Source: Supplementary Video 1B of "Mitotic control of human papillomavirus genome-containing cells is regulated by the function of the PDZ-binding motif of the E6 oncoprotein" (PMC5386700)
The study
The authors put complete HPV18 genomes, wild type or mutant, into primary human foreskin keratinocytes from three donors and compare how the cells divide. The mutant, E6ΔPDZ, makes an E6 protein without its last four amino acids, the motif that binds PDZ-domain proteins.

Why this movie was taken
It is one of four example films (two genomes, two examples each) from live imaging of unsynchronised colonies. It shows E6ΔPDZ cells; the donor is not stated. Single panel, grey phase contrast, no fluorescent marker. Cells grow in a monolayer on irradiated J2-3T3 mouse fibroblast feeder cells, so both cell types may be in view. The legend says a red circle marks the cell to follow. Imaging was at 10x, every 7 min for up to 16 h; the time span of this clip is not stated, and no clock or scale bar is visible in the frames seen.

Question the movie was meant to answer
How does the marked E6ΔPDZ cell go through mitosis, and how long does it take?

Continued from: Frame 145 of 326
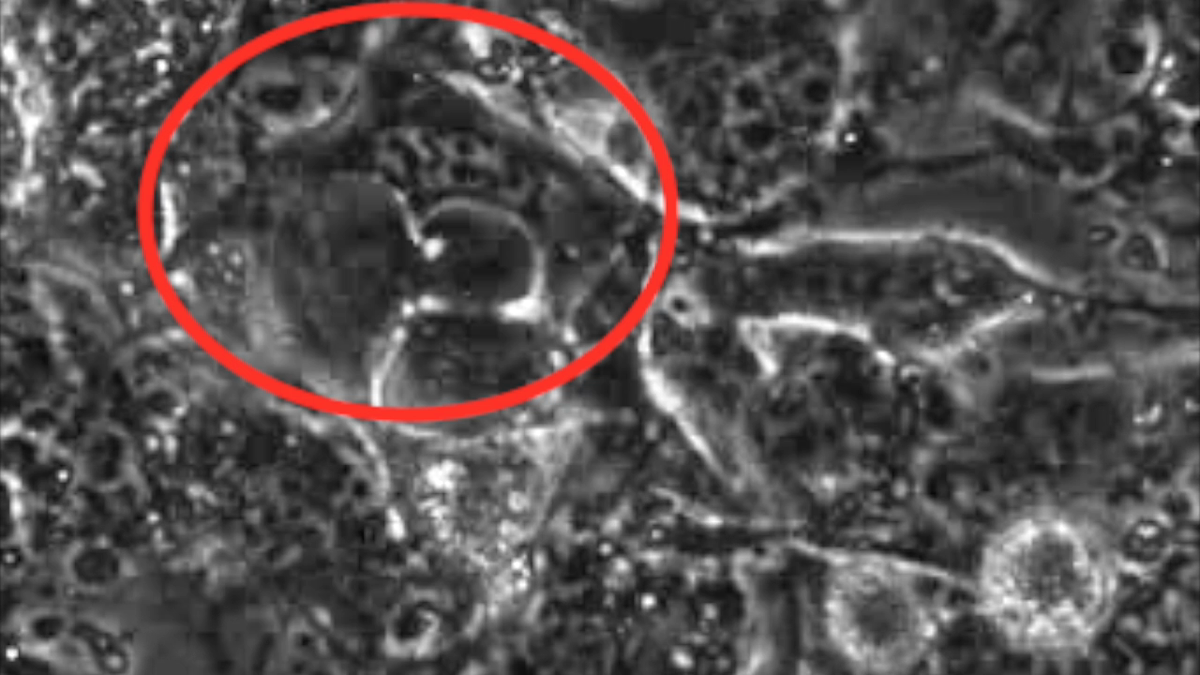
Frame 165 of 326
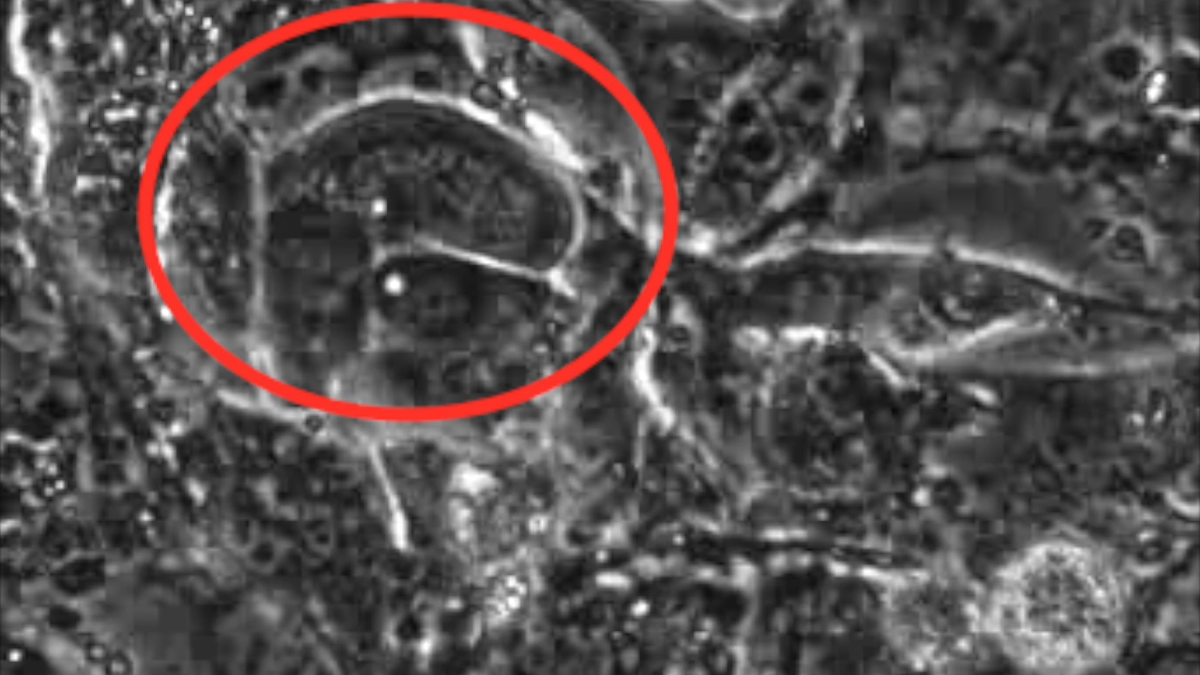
The marked cell's daughters are leaving mitosis: cortical tension relaxes and they flatten back into the sheet. Their bright rims fade within one image change and the furrow between left and right becomes a thin border. Two faint round outlines then appear on either side of it, probably reforming nuclei, the right one clearest beside the bright granule. The border separating the right and lower lobes disappears. Its furrow may have regressed, merging those lobes into one cell, or the daughters may simply be too flat to show a boundary, so three lobes need not mean three lasting daughters.

In the last image change a smooth dome suddenly outlines the mottled region above, where the cluster of neighbouring nuclei lay, with a sharp straight edge against the right daughter. A neighbour is probably contracting, perhaps starting mitotic rounding, since no separate nuclear outlines remain in the mottled area, which may be condensing chromatin. A respreading daughter or a focus change could contribute; no chromosome plate is resolved.

This spans four image changes, about 28 minutes if none were skipped. At lower right, the smaller sphere dims without cleaving.

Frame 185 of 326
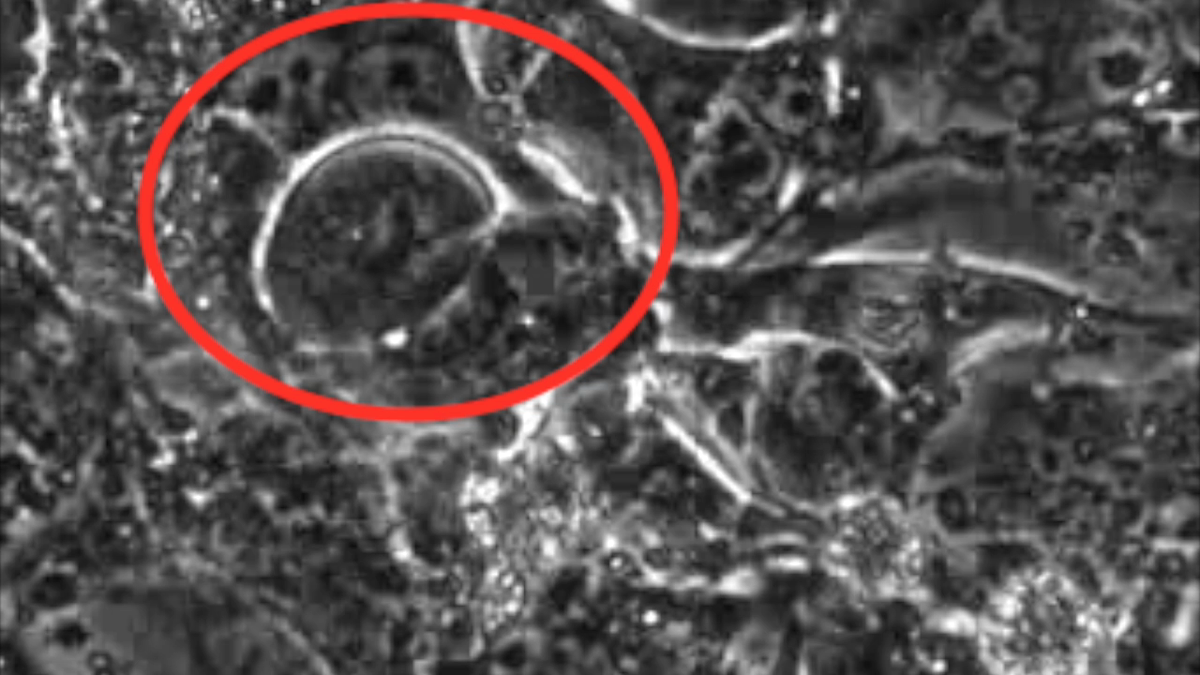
A second cell is rounding up for mitosis where the domed neighbour lay, so the dome probably was early mitotic contraction. Its far end draws in beside the right daughter, and its outline closes into a smooth, nearly circular body with a thick bright rim, as cortical tension lifts it off the substrate. Within one image change a dark bar flanked by paler zones appears near its centre. The bar persists, though faintly by the end, and could be a metaphase plate seen edge-on or two condensed masses beside a cleft; it has not separated and no furrow forms.

The left border vanishes in that same change, and the space I assigned to a left daughter now lies inside this outline. That lobe may have been part of this cell, fused with it or become covered, so my count of three daughters weakens further. The circle encloses both mitoses, so which one the authors timed is uncertain.

The right daughter stays flat and spreads into the vacated space; its probable nucleus is less distinct. This spans about 28 minutes if no images were skipped.

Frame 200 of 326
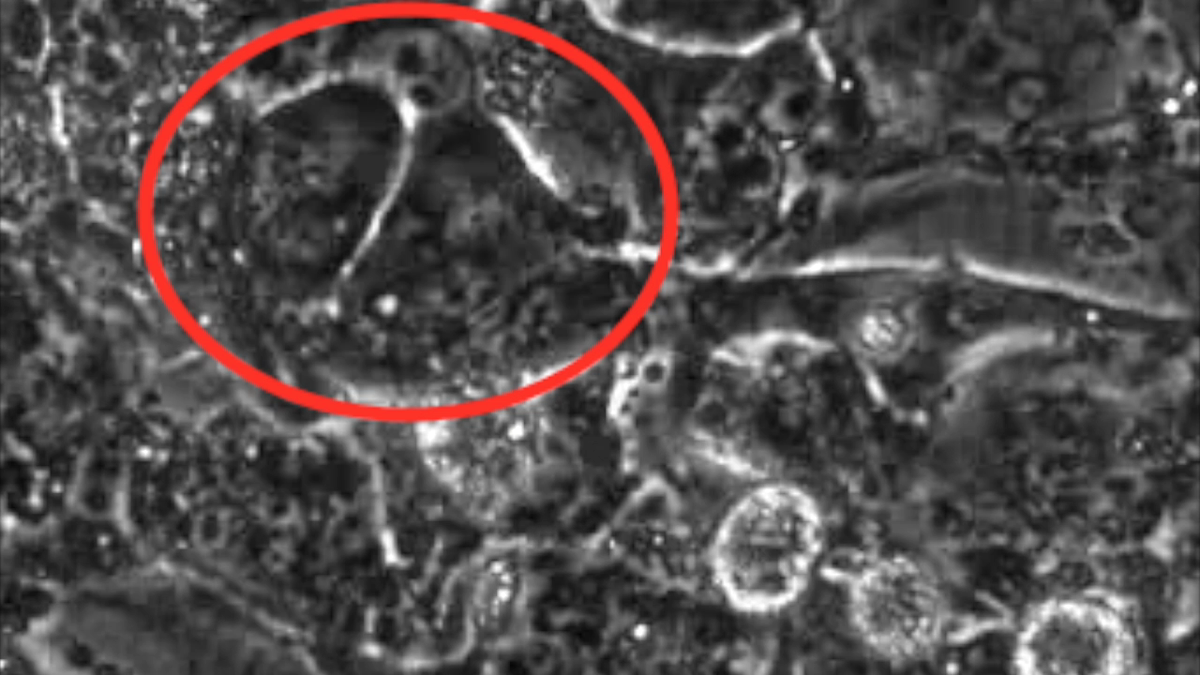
The second marked cell has divided in two, so its dark bar was very probably a metaphase plate seen edge-on. The bar holds for one more image change. Within the next, two dark, curved chromosome masses lie apart, and a notch cuts down from the upper edge midway between them, at right angles to their axis. That is a bipolar anaphase, probably with the spindle midzone activating RhoA and an actomyosin ring there. If this cell came from the cluster of nuclei seen earlier, it may have held more than one and still built a two-poled spindle. The furrow deepens visibly from one side only; in HeLa cells, stronger adhesion to the substrate holds back the attached side of the furrow (PMC4949487), so contact with neighbours or substrate may restrain this one.

One change later a thin border separates the daughters and the masses are no longer distinct, as expected if chromosomes are decondensing while the cells flatten. From dome to separated chromosomes took about six image changes, roughly 42 minutes if none were skipped. The right daughter's boundary with the earlier division's flat daughter has faded, perhaps through overlap.

At lower right a granular, bright-rimmed sphere appears within one change, rounding up or drifting in; it has not cleaved.

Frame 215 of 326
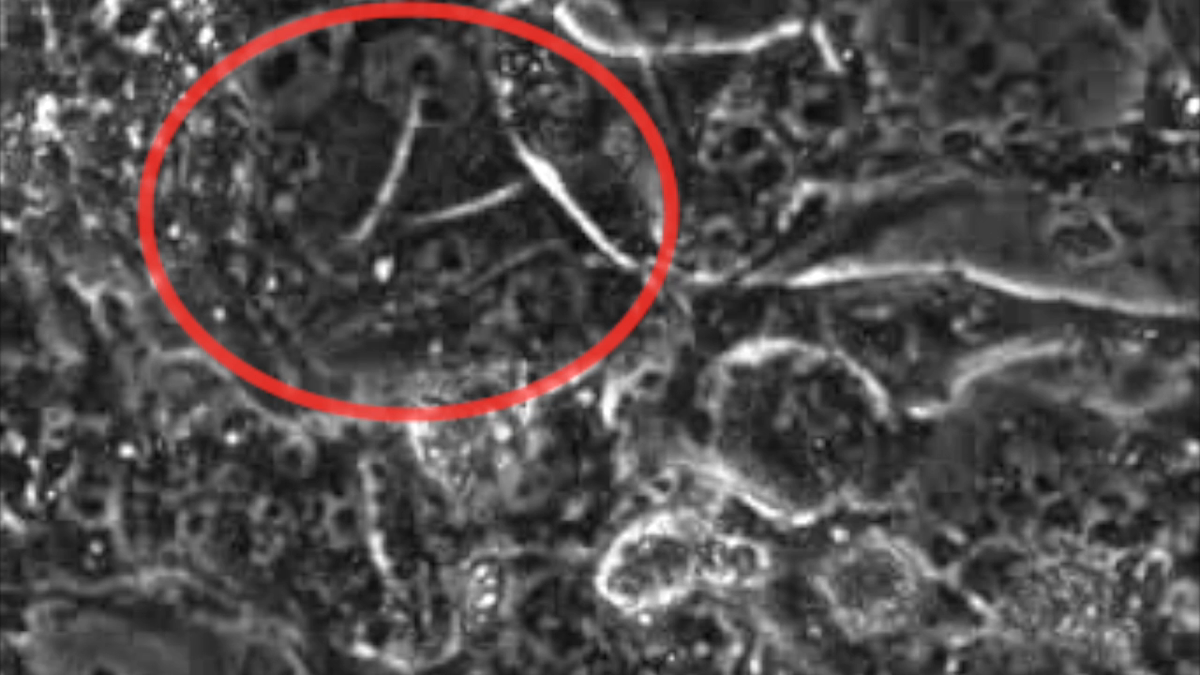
The second division's daughters are settling back into the sheet as the cortical tension of mitosis relaxes and adhesion returns. Their high arched rim vanishes within one image change, while the border between them persists as a thin, straight line, so this cleavage shows no sign of regressing. A second border appears beneath the right daughter, facing the flat cell left by the first division. This supports overlap rather than fusion as the reason that boundary had faded. New nuclei are too faint to assign securely.

Outside the circle, a neighbour below and to the right draws its ragged edge into a smooth, nearly circular outline, which could be early mitotic rounding, though no chromosome plate is resolved. The granular sphere beneath it breaks abruptly into lobes, broadens, then contracts into two unequal bodies. Those repeated shape changes fit blebbing and death better than ordered cleavage, but abnormal cytokinesis remains possible. Another sphere collapses into a diffuse granular patch without dividing, probably by disintegrating or flattening. This spans about 21 minutes if no images were skipped.

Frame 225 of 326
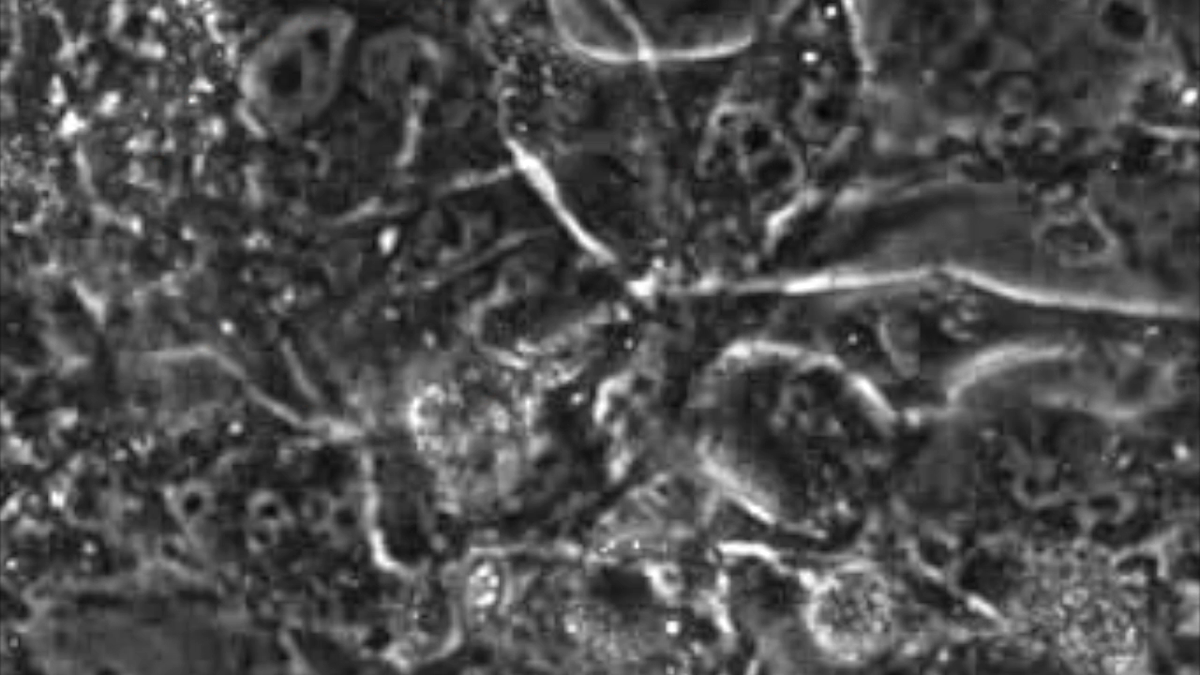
The second division's daughters keep respreading as their mitotic cortex relaxes and they rebuild flat contacts. The border between them shortens and dims over two image changes, about 14 minutes if none were skipped, while the border beneath reaches further under both. The cells are probably sliding edge over edge or remodelling junctions, though regression of the furrow cannot be excluded now that its line is incomplete. No daughter nucleus can be assigned securely; the crisp nucleus at the upper left probably belongs to the interphase neighbour. The marker circle fades out here, but it has enclosed both mitoses, so it does not settle which was timed.

The large neighbour that I thought might be rounding instead loses part of its rim and shows small dark bodies inside, probably nucleoli, so mitosis looks less likely. Below it, the two-lobed body first broadens into one outline, then collapses into a flat, mottled patch. That strengthens the case for death over cytokinesis, although respreading remains possible.

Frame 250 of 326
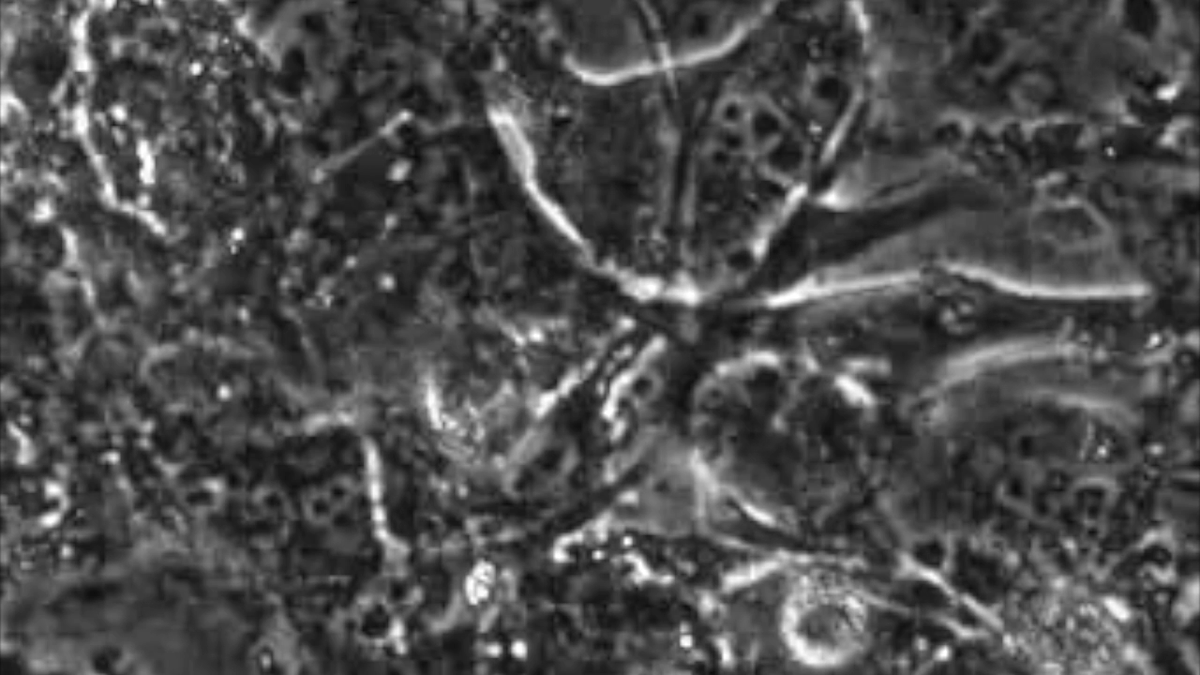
The second division's daughters remain flat and continue to merge optically into the sheet, without rounding again or reopening a furrow. The two thin lines across their area shift and fade, leaving a short segment nearer the upper interphase neighbours, so the cells are probably still sliding and remodelling contacts. The daughters can no longer be traced securely, and fading lines alone do not prove fusion.

Beside them, two neighbours draw their lower edges into one smooth, U-shaped margin, while the border between them becomes a clear line. The curve suggests shared actomyosin tension, though spreading could also lift that edge. The right cell keeps dark bodies that are probably nucleoli, so it appears to be in interphase.

The large neighbour I suspected of rounding breaks its rim further without forming a plate, weakening mitosis again. Below it, the two-lobed body that had collapsed stays flat and does not regather, which fits death, although respreading cannot be excluded. The rounded cell beside it, present well before that collapse, sharpens its rim, loosens and sharpens again without cleaving. Just below the marked cells, the granular remnant of the early blebbing cell draws a partial rim around itself and then loses most of it. This spans about 35 minutes if no images were skipped.

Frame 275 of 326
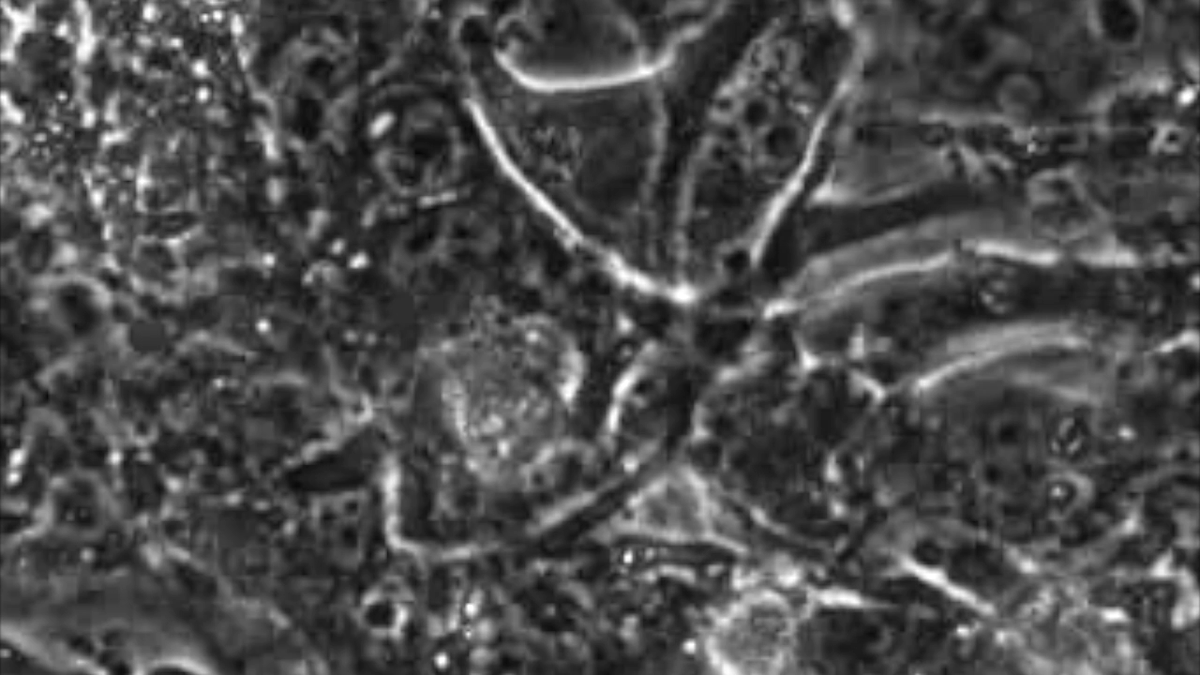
The granular body just below the marked cells, below and to the left of the junction where the U-shaped margin ends, is gathering again into a rounded mass. It has probably lain there since the early blebbing cell broke down, so this is more likely a remnant being compacted, taken up or overgrown by a neighbour than a new cell starting to round. It begins as a short bright arc beside scattered granules, fills in over about 28 minutes (if no images were skipped), then gains a smoother right-hand edge in the last change, without a chromosome plate or furrow; a focus change may sharpen it.

Around it, separate border segments join into one angled margin, and a dark gap opens outside its left corner. The enclosing cell is probably contracting or lifting its edge as contacts there loosen.

The two neighbours keep their taut U-shaped margin, but their shared border now reads as two edges with a dark strip between, so they may be separating. The right one narrows yet keeps its probable nucleoli, favouring interphase. The lower-right sphere shifts and roughens without cleaving. The marked divisions' daughters remain untraceable.

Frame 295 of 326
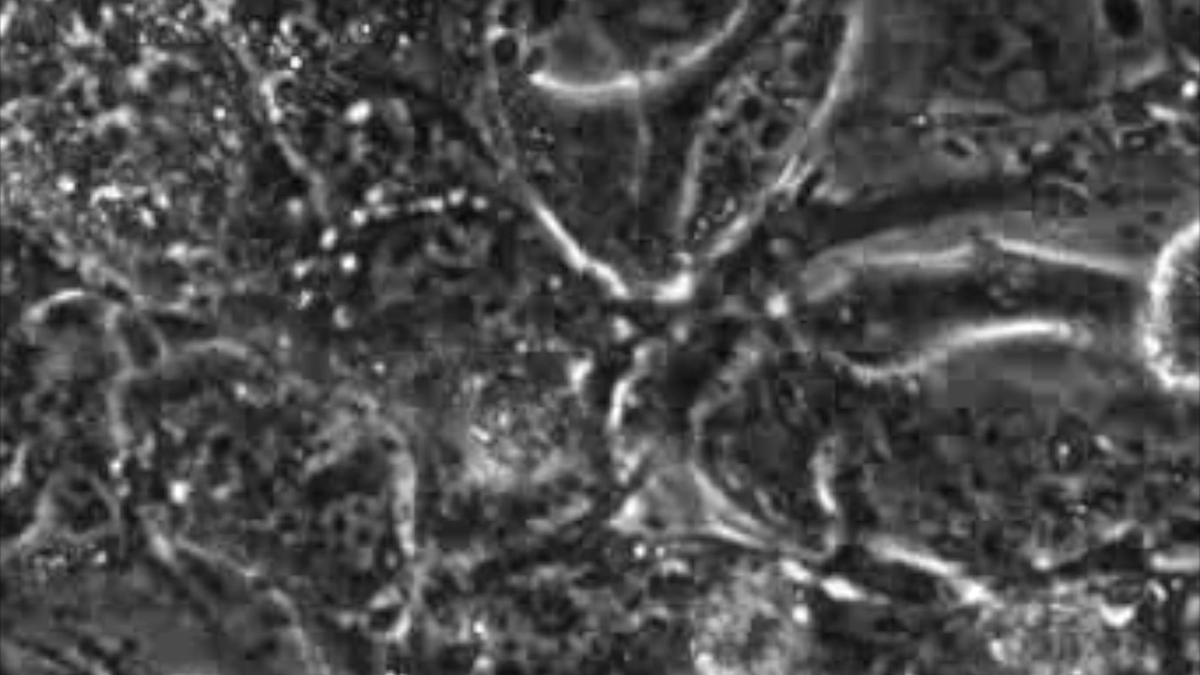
The granular body below the junction fails to become a mitotic sphere. It keeps a lobed, partial rim for most of the interval, then spreads into a diffuse, speckled patch without a plate or furrow. This weakens my suggestion of a cell starting to round and favours a breaking-down or overgrown remnant, though overlap or focus could hide its edge. The margin enclosing it loses its lower part while its left side persists, so that contact is probably being remodelled.

To the right, broken border segments join into one smooth, sinuous edge, probably as neighbours' cortices come under shared tension. The strip between the two cells above the U-shaped margin widens slightly, supporting their separation.

At the right edge of view, a large bright-rimmed, rounded cell appears within one image change. It may be a mitotic cell or a detached, dying one that moved in; no chromosomes are resolved. This spans about 28 minutes if no images were skipped.

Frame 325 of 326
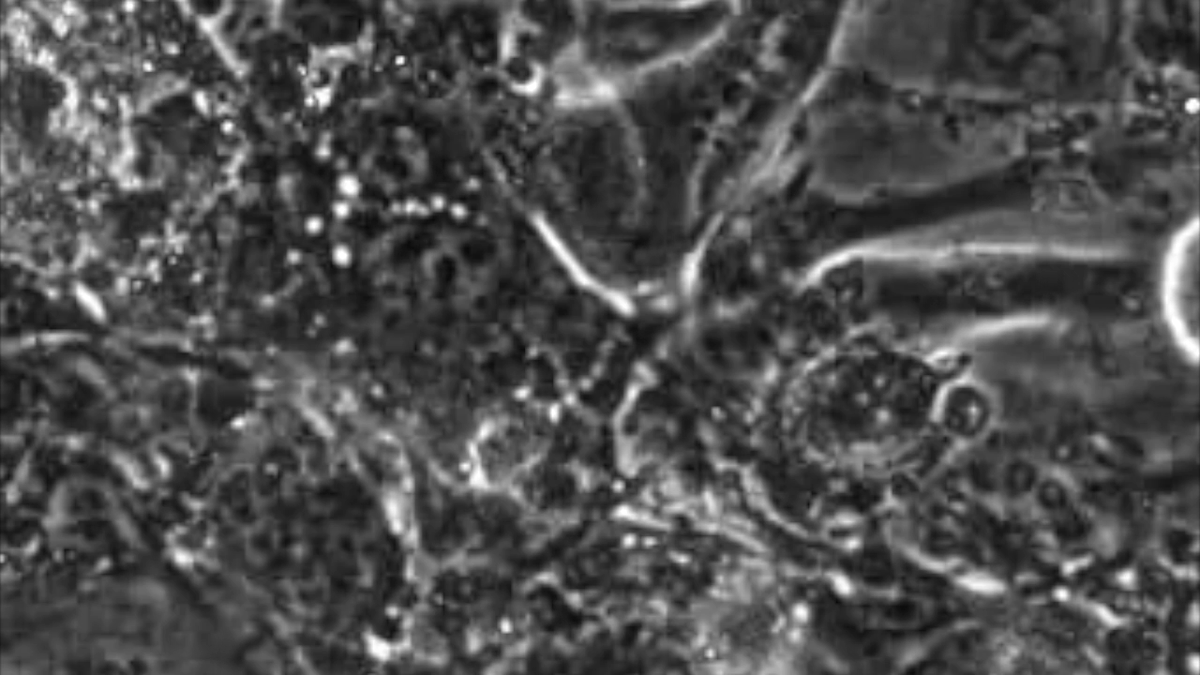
A cell beneath the junction, between the U-shaped margin and the cells to its right, is reorganising its interior without clear mitotic rounding. Granules first ring a dark centre, then resolve into partial concentric outlines, and over the last three image changes the structure becomes a speckled oval farther from the junction. It may be a nucleus with organelles crowded around it, a large vacuole, or a cell lying over or inside its neighbour; no chromosome plate is resolved. A dark, curved pocket beside it gives way within one change to a small sphere with a crisp rim and dark core, which then persists. That is probably a bleb, vacuole or apoptotic body.

The remnant below and left of the junction gains a partial ring, so it has not simply dispersed. The rounded cell at the right edge smooths its rim, making mitosis more plausible, but it does not divide in view. All this spans about 42 minutes if no images were skipped. The clip ends without settling the fate of the first division's lobes.

